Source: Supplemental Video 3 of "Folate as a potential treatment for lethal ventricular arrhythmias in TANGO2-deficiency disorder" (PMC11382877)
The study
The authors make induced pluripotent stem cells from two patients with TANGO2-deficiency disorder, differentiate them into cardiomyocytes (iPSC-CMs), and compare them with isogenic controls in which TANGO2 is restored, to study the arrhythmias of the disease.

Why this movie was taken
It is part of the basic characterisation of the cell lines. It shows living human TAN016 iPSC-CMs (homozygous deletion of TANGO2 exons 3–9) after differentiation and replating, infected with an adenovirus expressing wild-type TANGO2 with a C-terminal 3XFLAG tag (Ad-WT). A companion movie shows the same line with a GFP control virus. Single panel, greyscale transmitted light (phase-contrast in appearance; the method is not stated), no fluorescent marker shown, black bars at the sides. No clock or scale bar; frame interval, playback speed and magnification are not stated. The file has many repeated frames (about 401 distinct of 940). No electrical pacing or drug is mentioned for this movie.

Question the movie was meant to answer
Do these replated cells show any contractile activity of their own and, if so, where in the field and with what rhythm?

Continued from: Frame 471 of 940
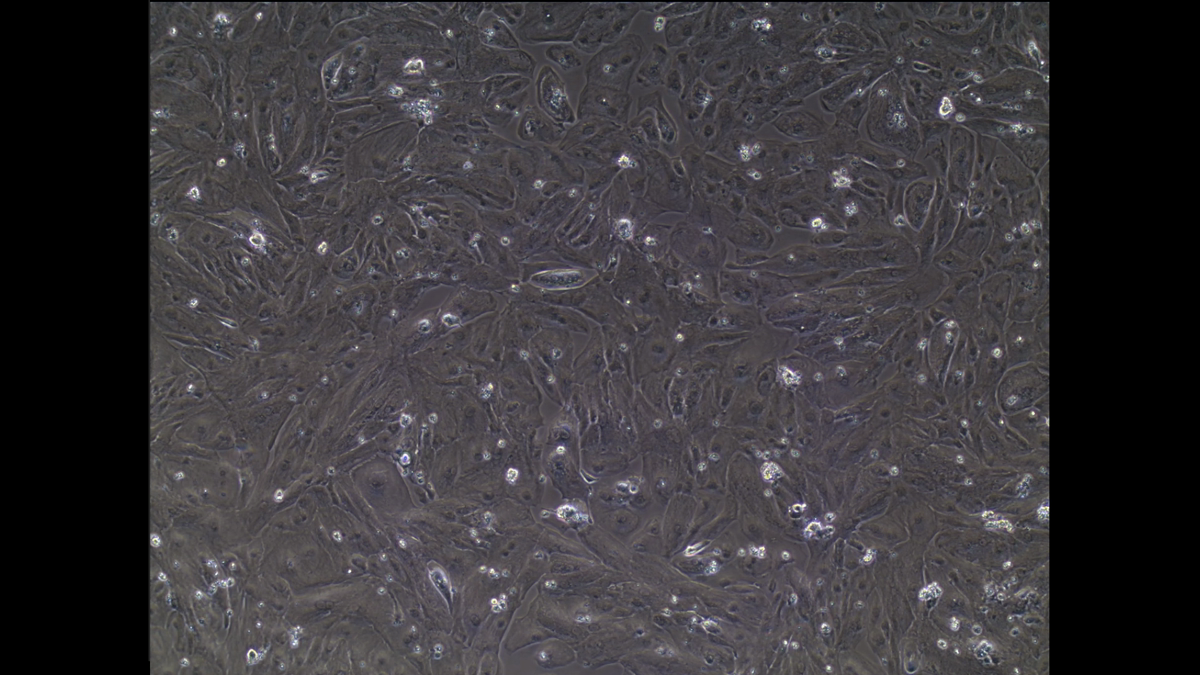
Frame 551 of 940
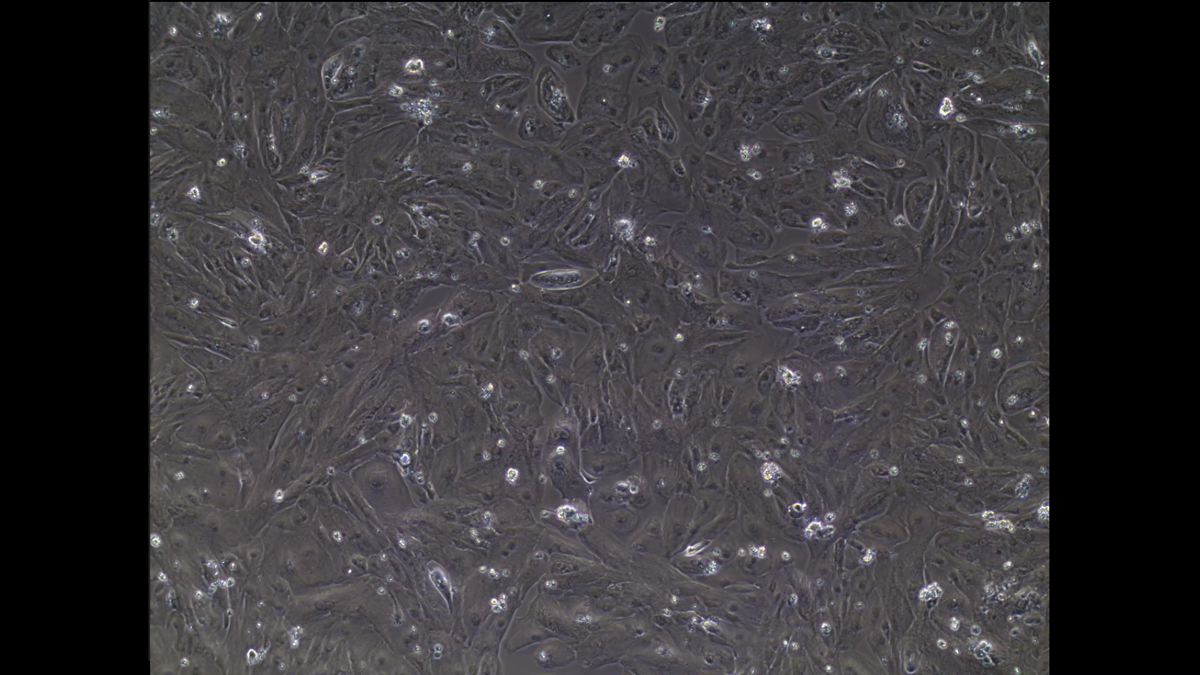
The sheet rests until about frame 541, then begins its fourth contraction at frame 543, roughly 171 frames after the third onset. By frame 551 shortening is about nine-tenths developed. The darker, more granular cell interiors belong to this beat: anchored cells that shorten should thicken and crowd their contents, and the movement is not confined to them. The long cells near the converging patch slide along their axis again, rounded cells are tugged, and the directions match the earlier beats across most of the field. This is one coordinated, weakly visible contraction and not a few isolated twitches.

Before it, the two granular clumps near one side of the field again shift and recover on their own, one from about frame 487 and the other from about 501, some 115 to 130 frames after the sheet's third beat. Because they move at slightly different times, they are unlikely to share a single trigger. Repetition at a nearly constant delay makes local myocyte activity more likely than chance settling, whether as local pacemaking or as after-contractions.

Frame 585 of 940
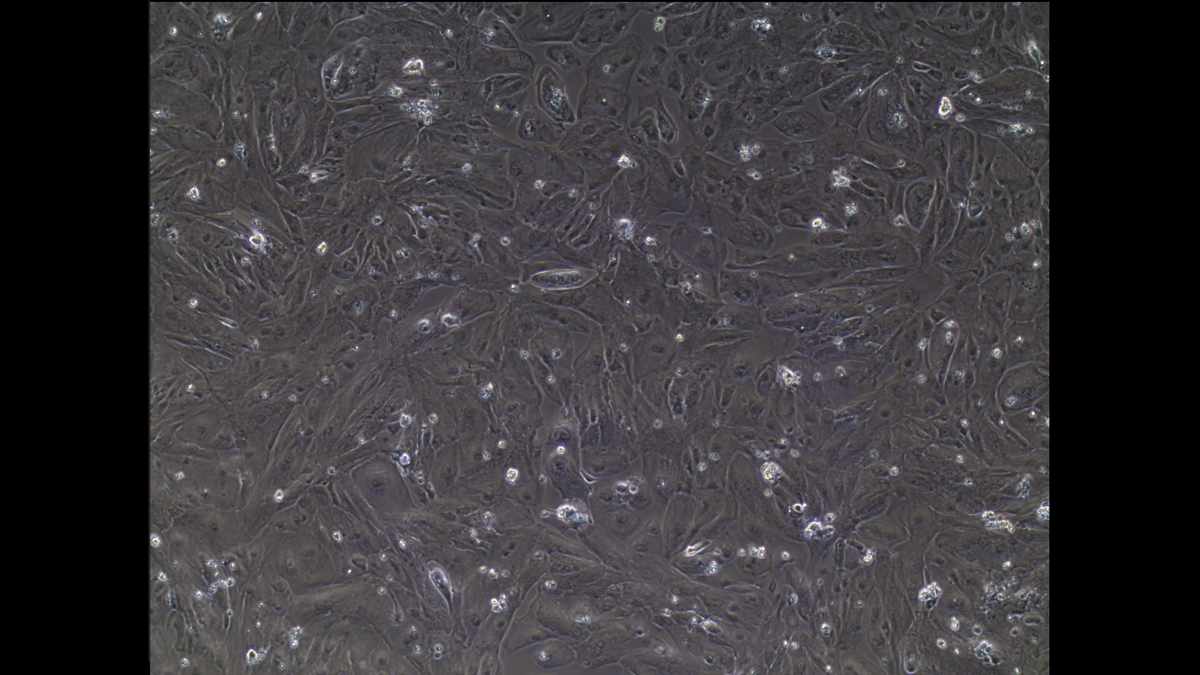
The sheet reaches the peak of its fourth contraction at about frames 557 to 563 and is relaxing for the rest of this interval. Half of the movement is released by about frame 573, and by frame 585 cells have passed through their resting positions into the late displaced pattern. The dark, granular interiors soften as the cells lengthen and thin again, and the long cells near the converging patch slide back, so form and movement reverse together as a twitch should.

In the fan, the cells keep nearly the same length and meeting area, while the rounded pair at the adjacent gap is carried and released. That fits a region that is either balanced between opposing pulls or partly passive.

Peak size agrees with the earlier beats within about five per cent, so contraction is neither fading nor building. Steady size suggests that sarcoplasmic reticulum calcium is refilled to a similar level in each cycle, although calcium itself is not recorded and the movement of anchored cells may not scale with force.

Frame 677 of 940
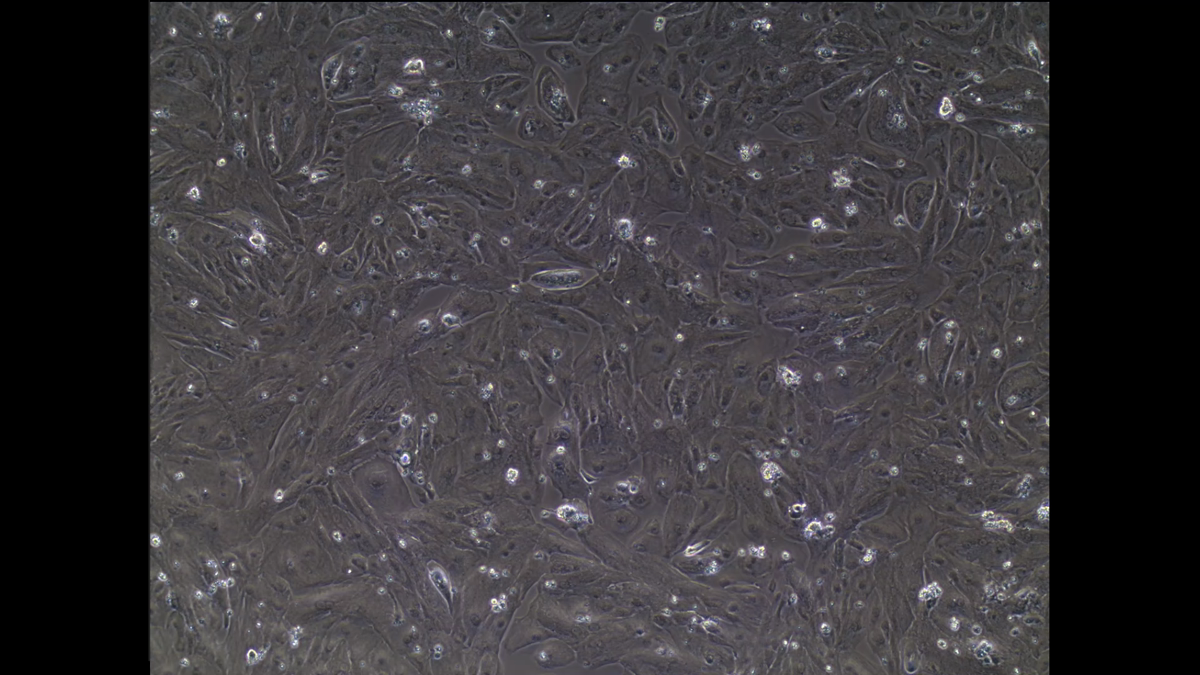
The sheet completes the relaxation of its fourth beat and then stays at rest. Around frames 590 to 605 many cells are held a little beyond or aside from rest, in the pattern that follows every beat so far. They return by about frame 625 and the sheet as a whole is still to frame 677. From onset to settled rest takes about 80 frames, so the cells are mechanically at rest for rather more than half of the cycle.

That long, stable diastole shows complete relaxation: gaps stay open and the elongated cells recover the same resting length, with no residual tightening to suggest calcium overload. The broad nucleated cell again takes no measurable part.

At the end of the interval, from about frame 671, the two granular clumps near one side of the field start another local shift while the rest of the sheet stays still. The delay after the sheet's beat, near 130 frames, is close to that seen in earlier cycles, which suggests that the sheet's beat resets them or triggers their later movement.

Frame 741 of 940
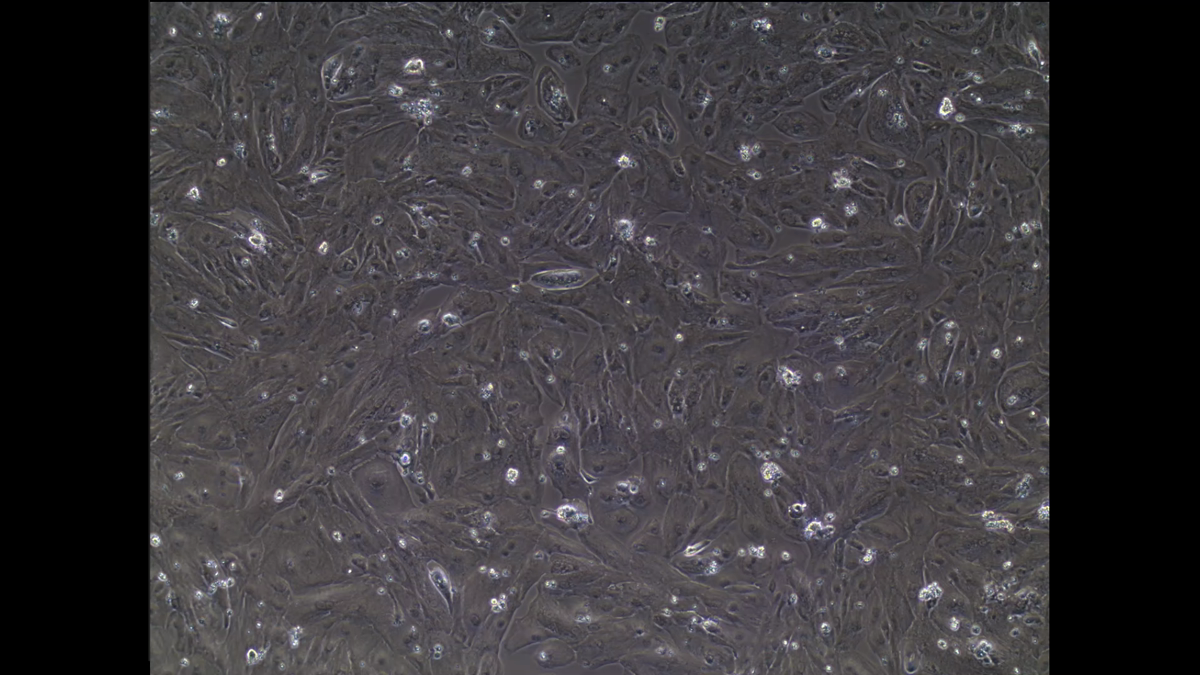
The sheet rests for most of this interval and then contracts for the fifth time, beginning at about frame 739 and reaching three-quarters of its full movement by frame 741. The interval since the fourth onset is about 196 frames, longer than the earlier ones of roughly 168, 176 and 172. The rhythm is therefore not perfectly even: the pause between beats lengthens. A slower diastolic drift to threshold in the leading myocytes would do this, as would a change in which cells lead. The crisper granules and borders in both converging patches accompany real displacement, so they belong to the beat.

The two granular clumps near the field side finish their own movement by about frame 691, nearly 50 frames before the sheet fires. Whatever activity they carry did not advance the sheet's next beat, which came late. That fits weak coupling: a few cells may be unable to supply enough current to bring a large resting sheet to threshold. It also fits an after-contraction confined to those cells.

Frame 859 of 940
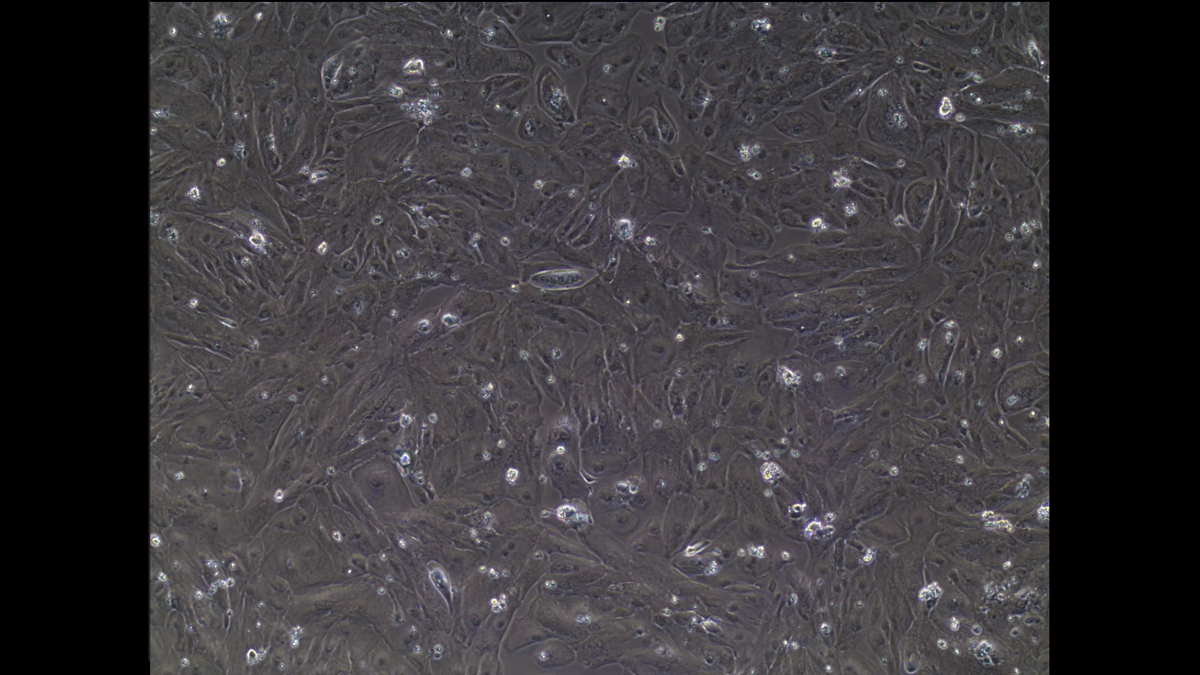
The sheet completes its fifth beat and rests again. Movement peaks at about frames 749 to 753, is half released near frame 767, passes through the usual late displaced pattern around frames 780 to 800, and settles by about frame 825. The twitch is as large and as long as those before it, about 26 frames at half height, even though it followed the longest pause. The variation so far lies in when the sheet fires and hardly in how it contracts.

In the patch of converging cells on the side of the field examined first, the meeting area stays nearly fixed while the long cells leading into it slide and return. Opposing pulls probably meet there. Steady actomyosin tension from stromal-like cells could help hold such an anchor, though cell identity is unknown.

From about frame 825 to 859 the sheet holds its original resting length, with the gaps open. Repeated full recovery argues against contracture or detachment during the recording. It does not show how much restored TANGO2 contributes.

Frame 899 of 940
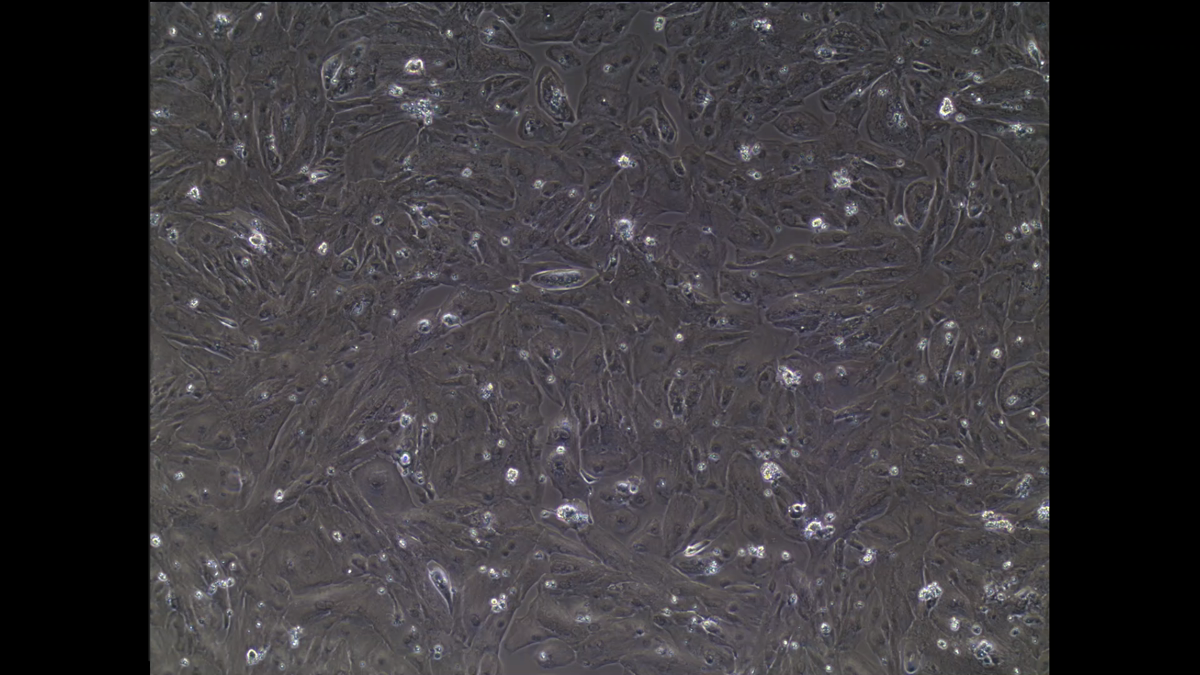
The sheet ends its pause and begins a sixth contraction at about frame 897, roughly 158 frames after the fifth onset. This is the shortest interval so far and follows the longest, about 196. The pauses therefore vary from beat to beat by more than the few frames of timing uncertainty. Small changes in the drift to threshold, or in which cells lead, could cause this; five intervals are too few to call it arrhythmia. At frame 899 nearly half of the movement is reached, which is why granules and edges look crisper while outlines are still close to rest.

The part of the field nearer the top is already displaced while the lower part is not. That order appears at every onset and could come from line-by-line image readout, so it is not evidence for a conduction direction.

During the pause, from about frame 861 to 877, the clump on the broad triangular cell near the corner shifts and recovers alone. The other clump does not clearly join this time, so their local activity is not tied together.

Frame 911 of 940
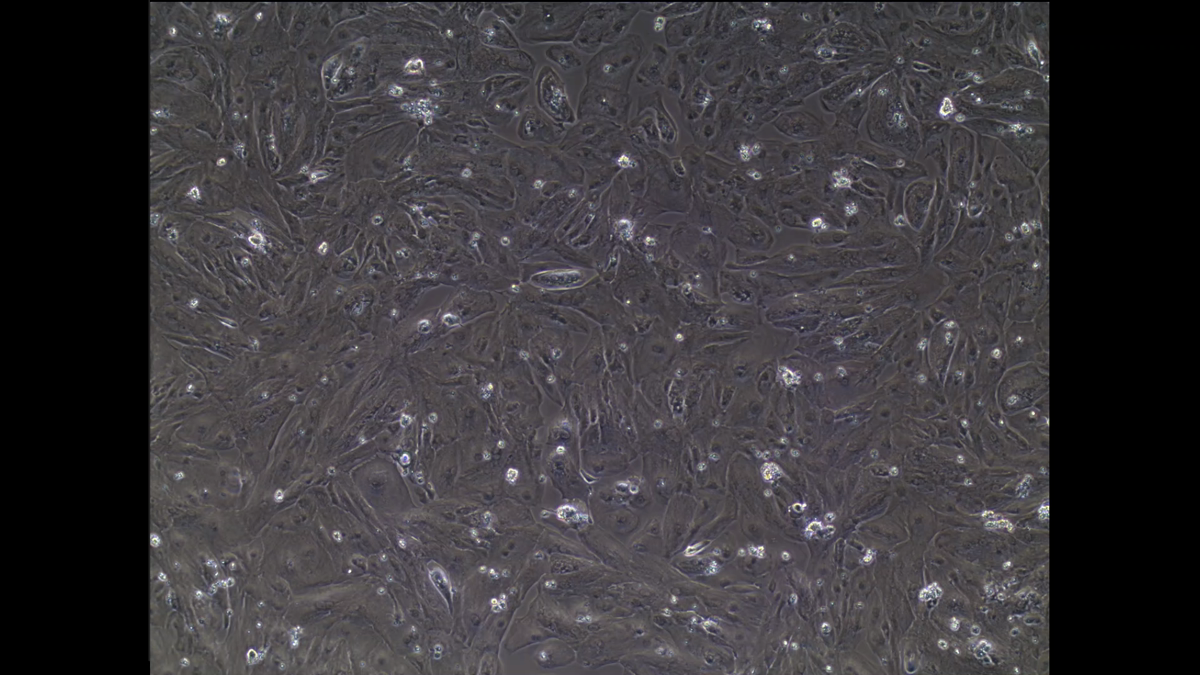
The sheet develops its sixth contraction through this short interval, rising from about half of its full movement at frame 899 to nearly all of it by frame 905 and reaching its peak around frame 911. The lower part of the field, still at rest at the first moment, has now joined. The long cells near the converging patch again slide along their axis by under one per cent of the group's length, and rounded cells on the sheet are tugged in the directions seen before. The same cells therefore contribute to each beat.

The fan below the small gap keeps its meeting point and the broad nucleated cell its border, so this part of the sheet shows little even while the rest is shortening. A quiet region here does not mean a quiet culture: cells balanced between opposing pulls, or non-myocytes, would look still.

The peak matches the earlier beats even though the preceding pause was the shortest, so calcium stores were apparently refilled well enough in the time available. No virus effect can be read from this.

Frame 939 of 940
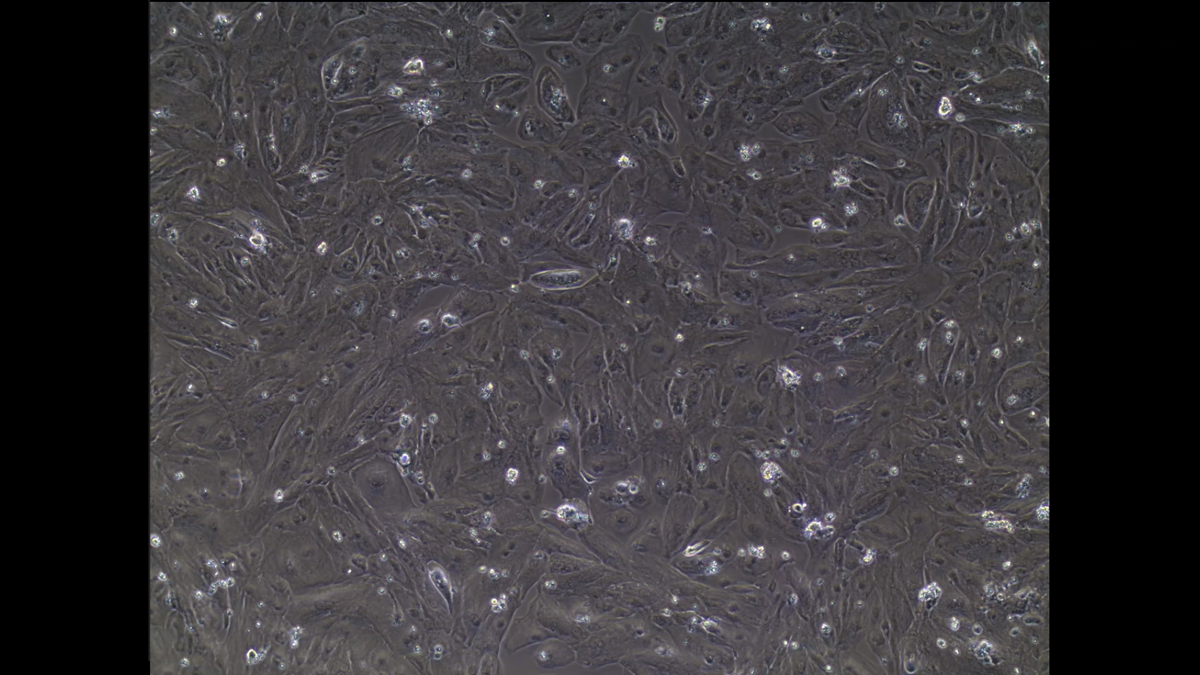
The sheet relaxes from its sixth beat as the recording ends. Movement holds at its peak to about frame 917, is half released by about frame 924, and has crossed the resting position by frame 939, where the cells stand in the brief late displaced pattern and have not yet settled. The rounded pair at the small gap is carried back with its neighbours, while the broad nucleated cell stays still.

Six contractions have now recurred across the field, about 158 to 196 frames apart and 174 on average, with nearly constant size and duration. This culture therefore beats spontaneously, slowly relative to the file length and with moderate variation in its pauses. The true rate is unknown because playback speed is not given.

The movement shows that excitation is shared widely, presumably through gap junctions. It does not reveal the pacemaker site, calcium handling, or which cells express the virus. Voltage or calcium imaging of the same field would locate the leading cells and test the isolated movements between beats, and FLAG staining would show which cells carry restored TANGO2.

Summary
Spontaneous beating in iPSC-cardiomyocytes needs three linked steps: depolarisation to threshold, calcium entry with sarcoplasmic reticulum release, and sarcomere shortening. Gap junctions then spread excitation between neighbours. This movie reports only the last step, as movement.

The replated TANGO2-deleted cells, given Ad-WT virus, form an almost continuous sheet that contracts six times, starting at about frames 27, 195, 371, 543, 739 and 897. In each beat, cells across the field shift in nearly the same directions, hold briefly, and release about half of the movement within 25 to 31 frames of onset. They pass through a second, late displaced pattern and settle at the original resting length about 80 frames after onset; the last beat is cut off before it settles. Outlines hardly change because the cells are anchored: even strongly moving long cells slide by under one per cent of their group's length. The sheet rests between beats, without contracture, retraction or detachment. Durations are in file frames because no clock or frame interval is given.

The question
Yes, the cells contract without mentioned pacing. About two thirds of the field moves measurably, with the clearest motion in long cells beside a converging patch and in rounded cells carried by the sheet. The broad nucleated cell below the fan stays still. Onset intervals are about 168, 176, 172, 196 and 158 frames (mean 174, spread about 8 per cent), each uncertain by several frames, while twitch size and width vary little. The rhythm is slow relative to the file and fairly, but not perfectly, regular.

No pacemaker site can be assigned. The top of the field moves slightly before the bottom at every beat, but line-by-line camera readout could produce this, and the companion movie shows much the same order. The GFP-virus companion also contracts about six times, at intervals near 156 to 172 frames. One field of each, with unstated timing, gives no evidence for or against rescue by TANGO2.

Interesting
1. Two granular clumps on flat cells near one side shift and recover alone in several pauses, about 115 to 135 frames after a sheet-wide beat (for example at frames 161, 317 to 340 and 671 to 691). They could be weakly coupled myocytes reset by the sheet but reaching threshold sooner, or after-contractions from spontaneous calcium release. I am fairly confident of the movement, not of its cause. Simultaneous voltage and calcium imaging would separate these, and comparison with GFP-virus and isogenic cells would test a link to TANGO2.

2. Relaxation is not contraction in reverse: the same second displacement pattern follows each beat whose relaxation is seen in full. Cells that relax more slowly may pull slack neighbours past rest, or the sheet may recoil elastically. In another iPSC-cardiomyocyte sheet, contraction and relaxation began at different places (PMC7511828). Single-cell calcium decay mapped against movement would test this.

3. Elongated cells converge on points that stay nearly fixed during beats. These may be anchors between opposing pulls, held partly by stromal-like cells, or simply regions with few myocytes. Traction-force microscopy followed by troponin T, vimentin and FLAG staining would show which cells pull, which are passive and which carry restored TANGO2.

